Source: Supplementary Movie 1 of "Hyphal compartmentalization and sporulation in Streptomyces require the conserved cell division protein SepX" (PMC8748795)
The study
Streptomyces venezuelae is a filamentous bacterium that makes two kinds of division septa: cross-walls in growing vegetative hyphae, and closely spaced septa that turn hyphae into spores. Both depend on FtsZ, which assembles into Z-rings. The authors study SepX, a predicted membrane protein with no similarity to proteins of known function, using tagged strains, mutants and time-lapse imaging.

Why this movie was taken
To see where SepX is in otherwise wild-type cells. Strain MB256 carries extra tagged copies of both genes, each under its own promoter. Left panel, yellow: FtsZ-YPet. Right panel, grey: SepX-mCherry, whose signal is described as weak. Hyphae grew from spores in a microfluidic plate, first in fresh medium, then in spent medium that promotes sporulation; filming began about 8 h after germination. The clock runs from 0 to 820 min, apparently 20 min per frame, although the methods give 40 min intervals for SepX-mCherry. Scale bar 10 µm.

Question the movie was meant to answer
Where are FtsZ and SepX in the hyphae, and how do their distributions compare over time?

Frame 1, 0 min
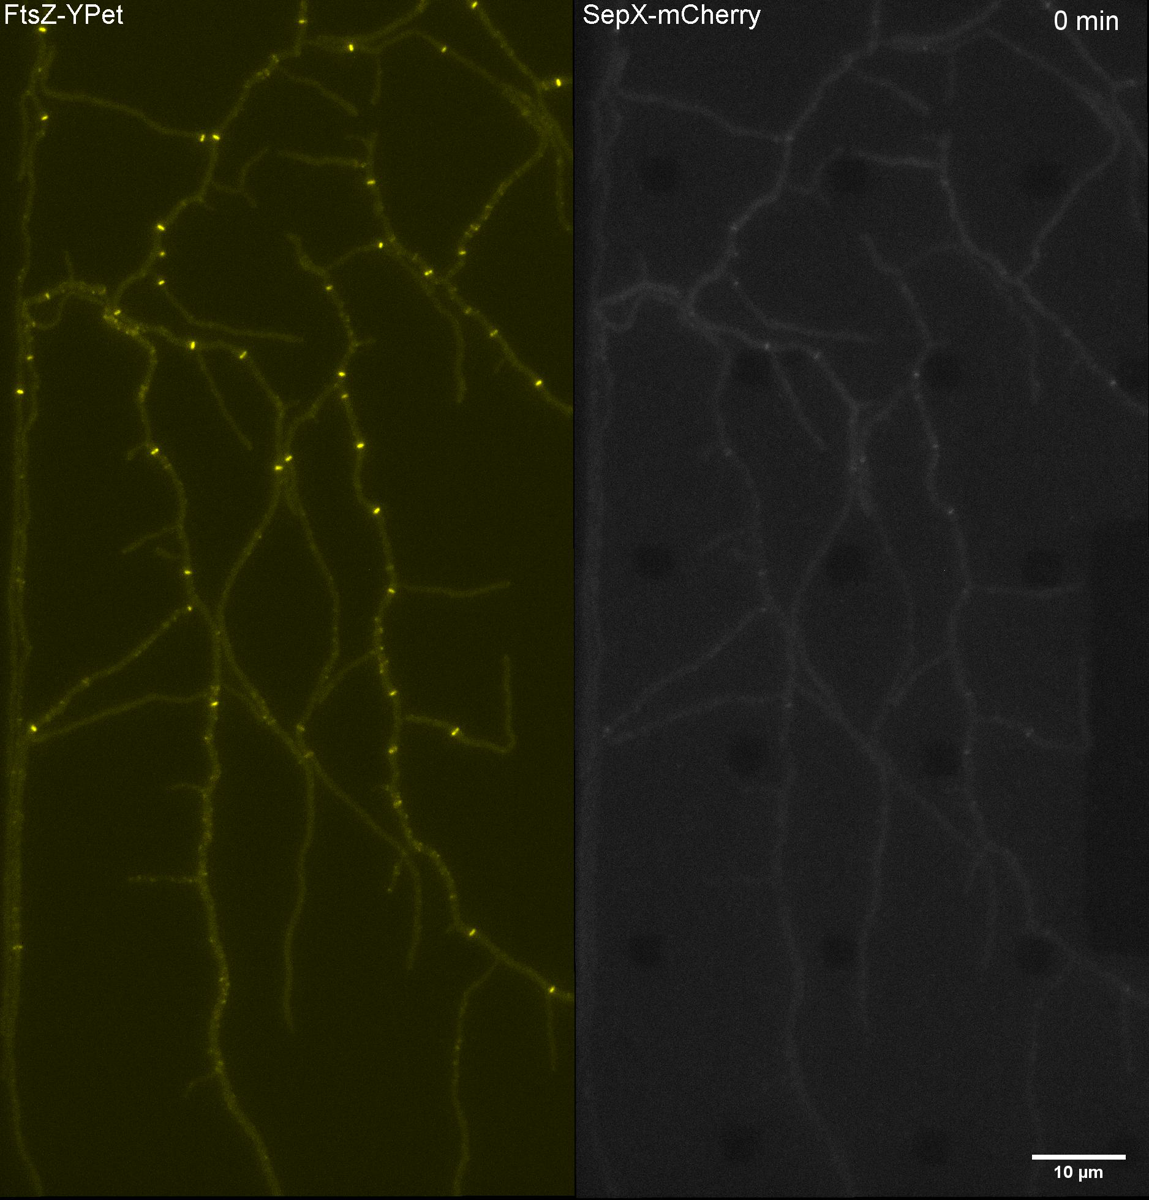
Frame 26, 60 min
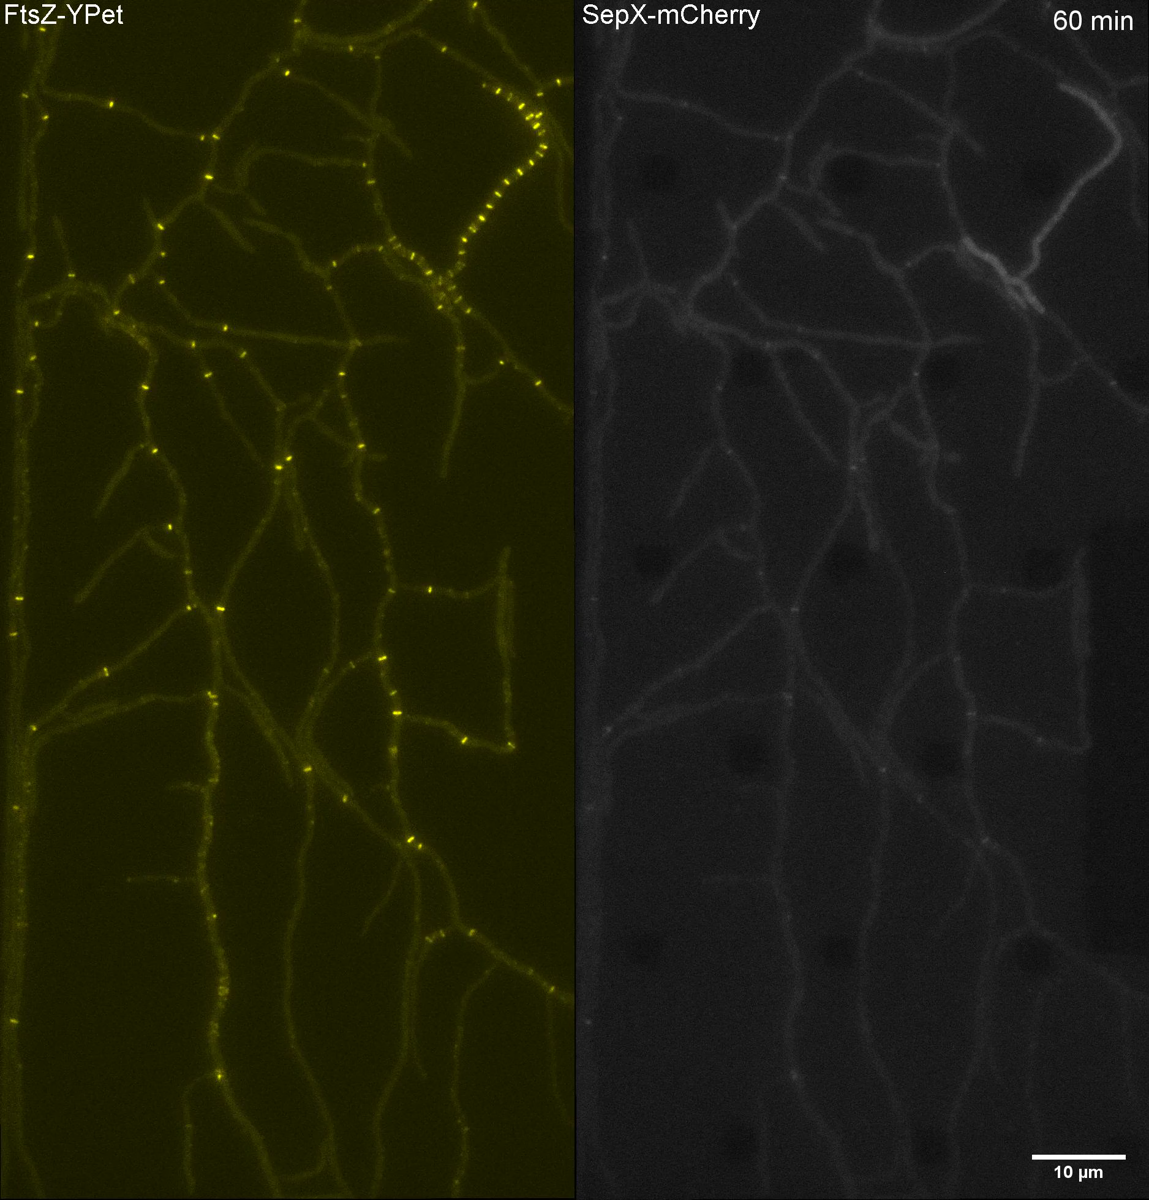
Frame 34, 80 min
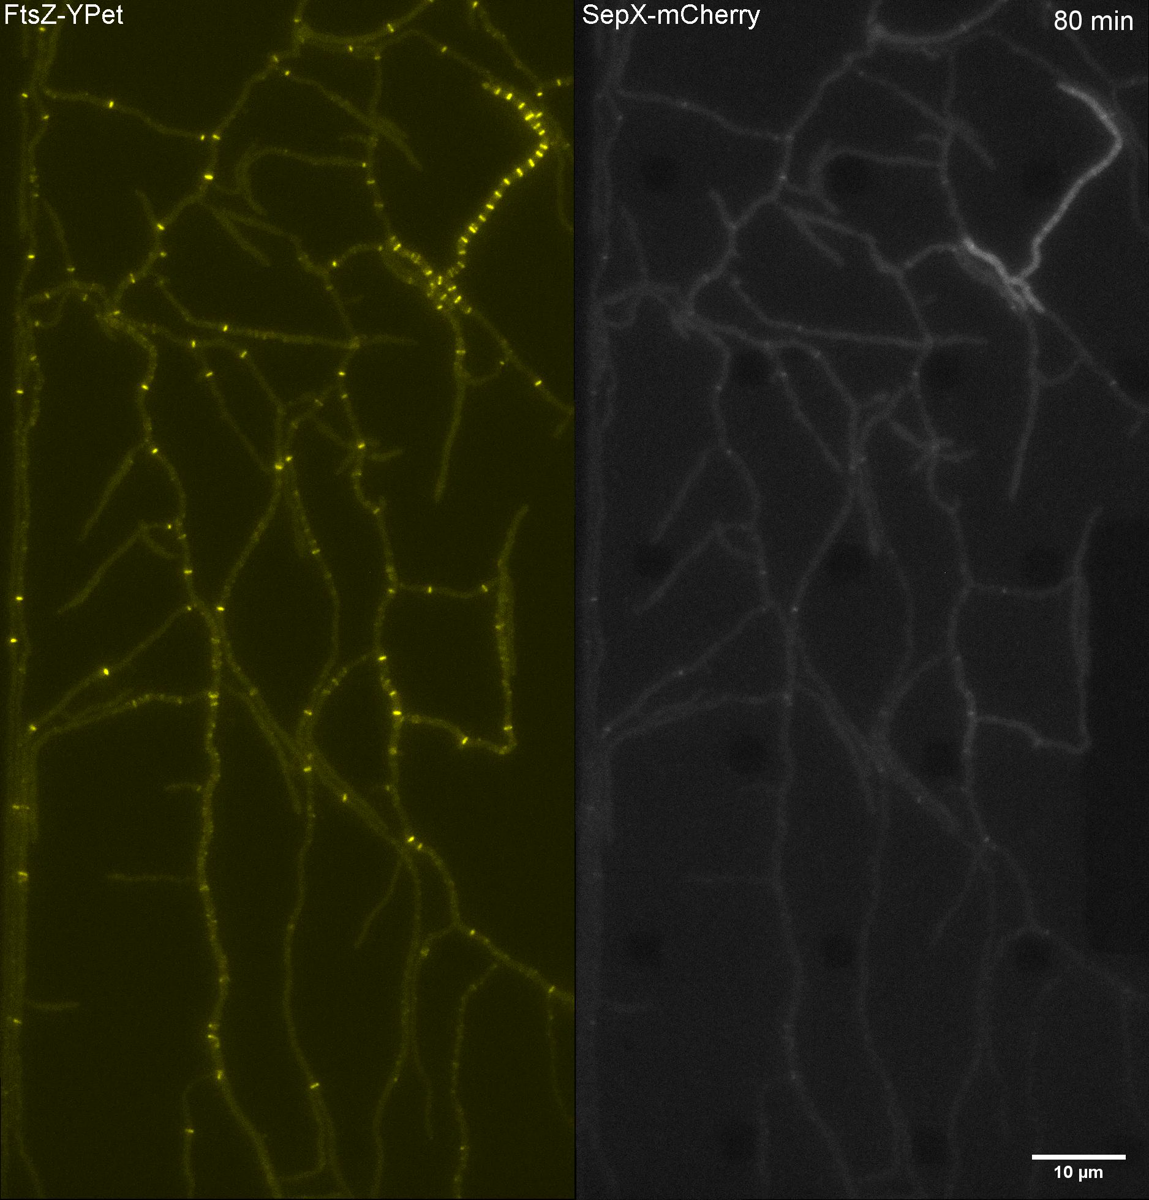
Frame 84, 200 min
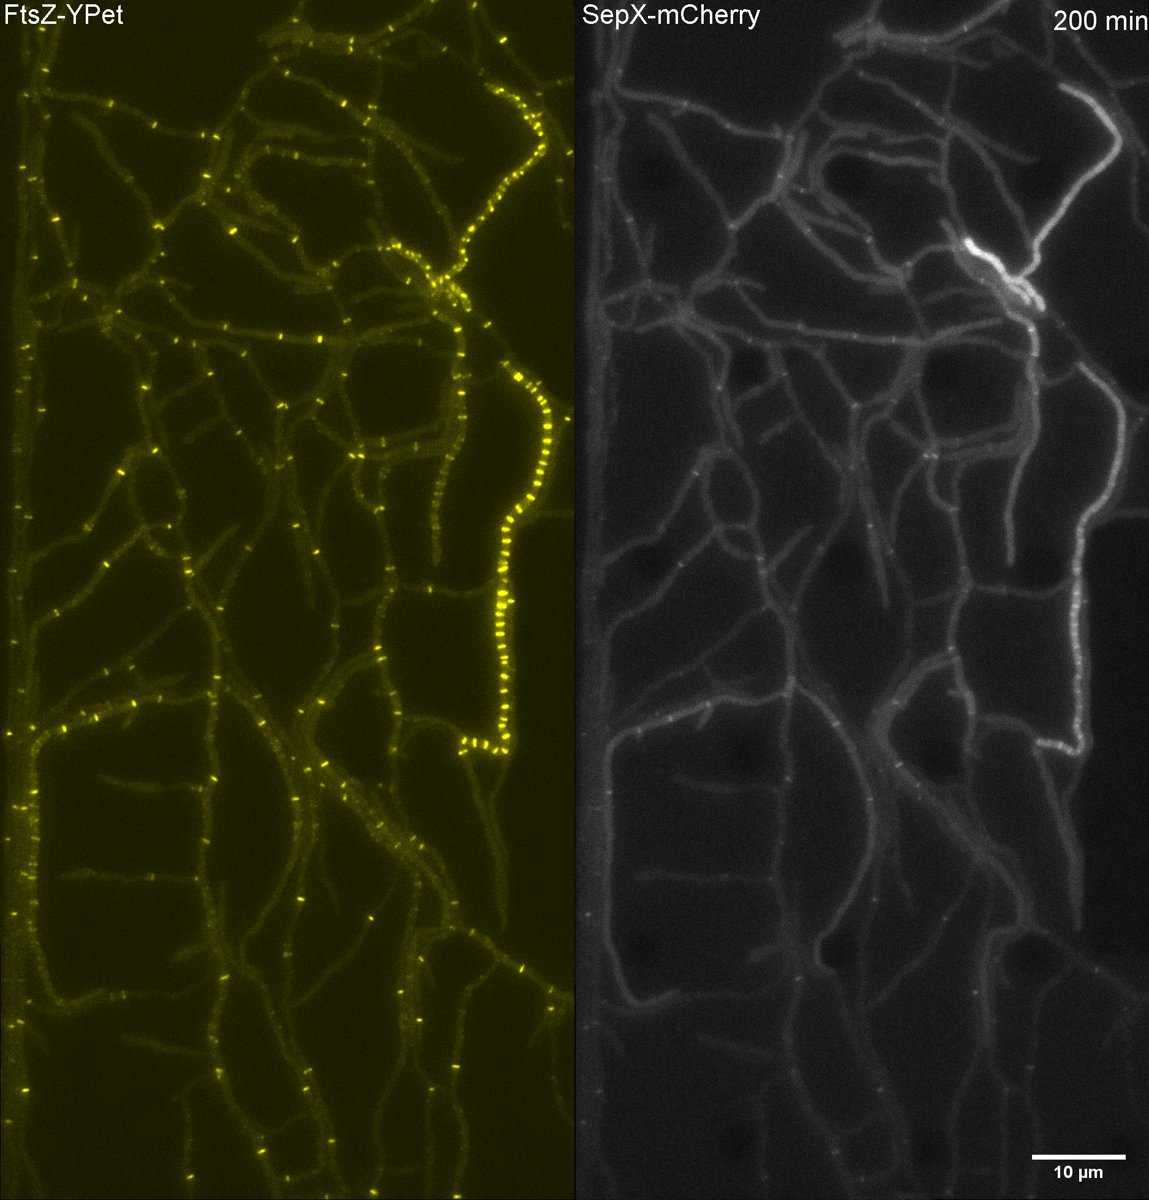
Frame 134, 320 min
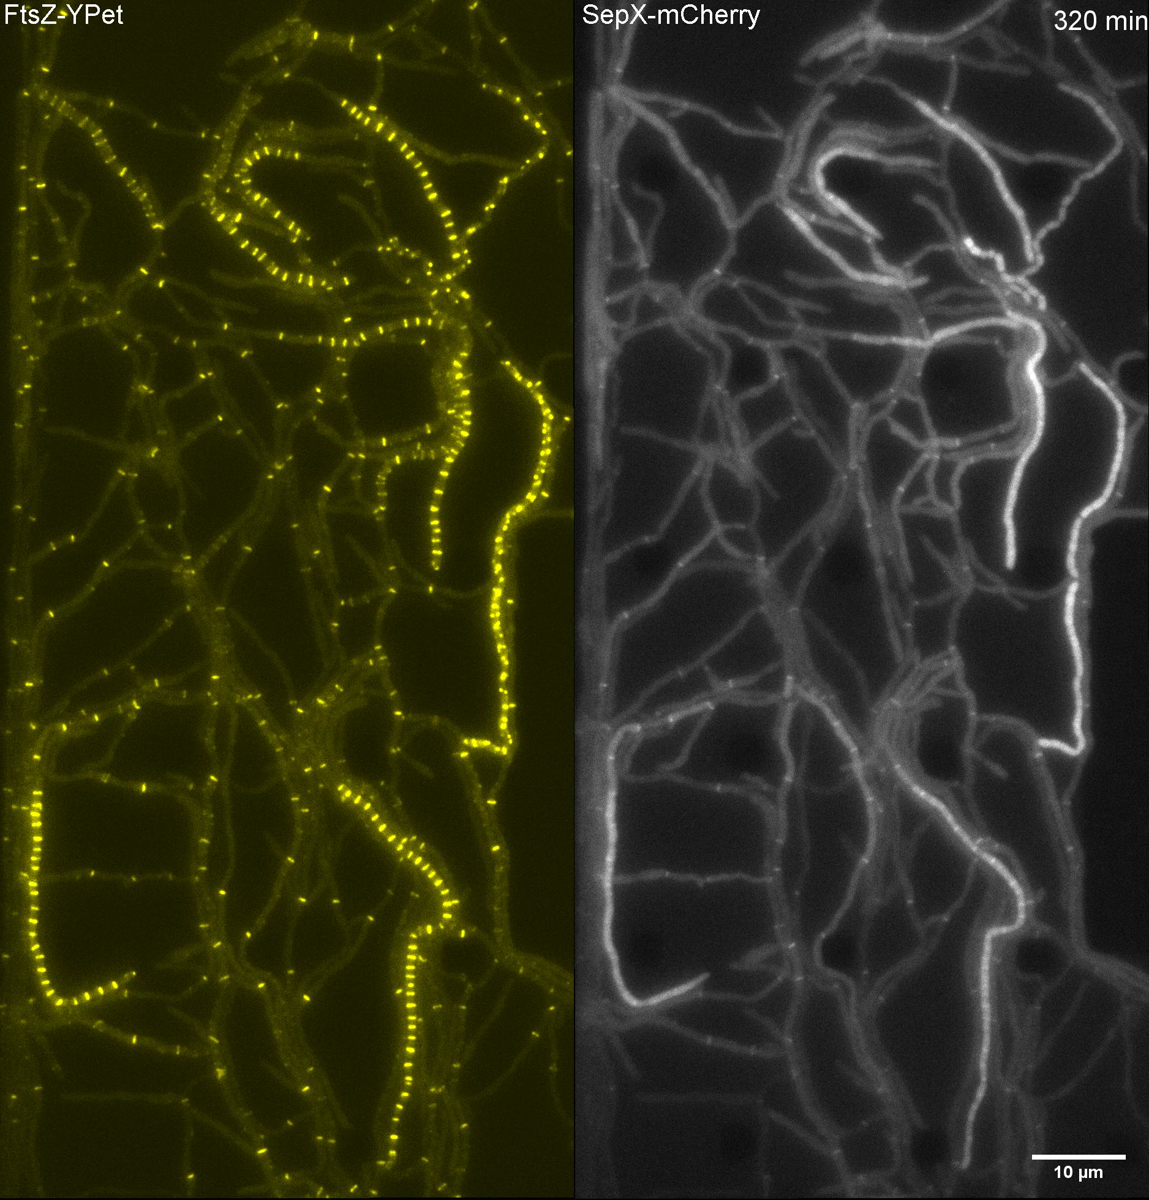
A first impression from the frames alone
SepX bands sit on young Z-rings only briefly, then vanish into a broad pool while FtsZ is still bright. Seen: weak SepX crossbands fall on the rungs while ladders sharpen (about 60-100 min in the first ladder, 140-240 min beside the gap, 260-320 min in others). They are lost as the rungs become spots, although the overall SepX signal stays high or rises. Inference: SepX may act at an early step of ring maturation and be released before constriction ends, unlike a divisome protein that stays to closure. Alternatively, a growing membrane pool may simply bury constant bands.

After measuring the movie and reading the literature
SepX bands on spore-division rings fade early
In all five spore-forming stretches measured in one movie, faint bands of the division protein SepX on the FtsZ rings lost their visible contrast before the FtsZ rings had gone, but a growing pool of loose fluorescent tag may hide some or all of what remains.

Whether SepX protein leaves the ring cannot be tested with these files: there is no soluble-mCherry, neutral membrane or septum-label control, and no other movie of the paper is described as imaging SepX. What can be tested is whether its bands fade.

SepX is a membrane protein found with FtsZ at vegetative cross-walls and sporulation septa. The first reader saw SepX bands disappear from ladder rungs while FtsZ was bright, and asked whether a rising pool had simply buried them. I measured each rung against its flanks in absolute grey levels. In 5 of 5 ladders, 98 rungs in one movie, the band rises with FtsZ to 10-18 grey levels and falls to about zero within 60-80 min. SepX reaches half-maximum 42-61 min before FtsZ, but FtsZ clipping in the rungs was not measured and could inflate that lag. FtsZ was at 61-75% of its maximum in three ladders at the loss, and only 44 and 54% in two. The bands peak with the FtsZ maximum, so they are not confined to young rings. Simple burial of a constant band is excluded, and drift, SepX saturation and rescaling do not explain it. Long-lived isolated FtsZ foci, probably cross-walls, keep SepX for more than 300 min, although in a dimmer pool and after selection for persistence.

The cause is open. Late septa are dark in SepX, while a membrane dye brightens them. Free mCherry outweighs intact fusion on the paper's blots. A closing septum would displace such a soluble pool and subtract from any remaining band; the edges do clear before the axis. My rough estimate, an inference, is that this accounts for about half of the loss and perhaps all in some ladders. Tag clipping would look the same as release. I put true decline of ring fluorescence at 0.55, and early release of intact SepX at 0.35.

The source paper has part of this. Its Discussion says SepX is more stable at vegetative than sporulation septa and suggests an early role. Its figures are stills and single-frame profiles, and co-localization frames were picked for clear signal in both channels. The time course and the order relative to FtsZ are what is left as new. A part-time Z-ring partner is a known kind, as for archaeal SepF.

A free-mCherry strain and a neutral membrane-mCherry strain filmed through the same stages, with a second tag on SepX, would decide it; a SepX band that survives correction for the soluble pool would refute early release.

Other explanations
(a) Constant band on a rising uniform pool: excluded as stated, since absolute contrast reaches zero in 5 of 5 ladders. 0.03.

(b) Persisting band cancelled by a bright soluble pool being squeezed out of the closing septum: for, negative late contrast and dark inter-spore gaps, free mCherry on blots, and loss always occurs when the pool is high (114-200). Against, rings had narrowed by only about 5-15% at the loss, and ladder A stays non-positive while its pool falls from 110 to 52, which is weak because closure continues. Decisive control not available. 0.35.

(c) Tag clipping, mCherry lost from septal SepX: for, the blots; nothing in the movie separates it from release. 0.2.

(d) YPet bleed-through: against, authors' single-label controls are dark and SepX/FtsZ slope goes from positive to negative in A and B with FtsZ still present. 0.02.

(e) SepX saturation, drift, focus, bleaching or rescaling: against, checks. FtsZ clipping is not excluded; it can change the lag but cannot create the SepX loss. 0.05.

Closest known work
Nearest: PMC8748795 (source paper, opened). Same strain and movie; already says SepX is less stable at sporulation than vegetative septa. Left as new: the time course in absolute units, peak with the FtsZ maximum, and loss of contrast ahead of FtsZ in 5 of 5 ladders.
PMC8178401 (archaeal SepF, opened, passages): SepF 'transiently co-localizes' with FtsZ; same kind of part-time Z-ring partner, different protein and organism, fixed cells.
PMC7968930 (SepH, S. venezuelae, opened, passages): co-localization with FtsZ at both septum types; no order of departure in the passages seen.
PMC9099993 (SCO2102, S. coelicolor, opened, passages): co-localizes with FtsZ in part of sporulation; no lag.
PMC9426451 (FtsN arrival, E. coli) and PMC2844427 (MinCDJ, divisome disassembly, B. subtilis): search abstracts only, not opened.
The searches made match titles and abstracts in open PMC only, so absence is weak evidence.

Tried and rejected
Rejected: constant band on a uniform pool; SepX saturation, drift, rescaling; bleed-through; edge pinching alone, since the axis loses contrast too.

Measurements against or weakening the reading: FtsZ only 0.44 and 0.54 of maximum at loss in B and E; in B FtsZ drops to 0.59 in the same frame step as the SepX fall; centre-line contrast was still 4.1+-1.7 in B at 260 min and 2.0+-2.2 in C at 360, so the axis clears later than the edges, as pinching would give; late negative contrast is mostly within null scatter in C and E; transverse shape reverses in D; 6-28% of persistent foci lack SepX excess and the mean declines late; foci were selected for persistence and used a different local baseline.

Not done: FtsZ clipping within ladders, per-rung lag counts (lags are ladder averages with rung bootstrap), any soluble or membrane control. Late spot tracking is unreliable. Pre-ladder values in B, C, E were not used. First tracing script failed on array widths, then fixed.

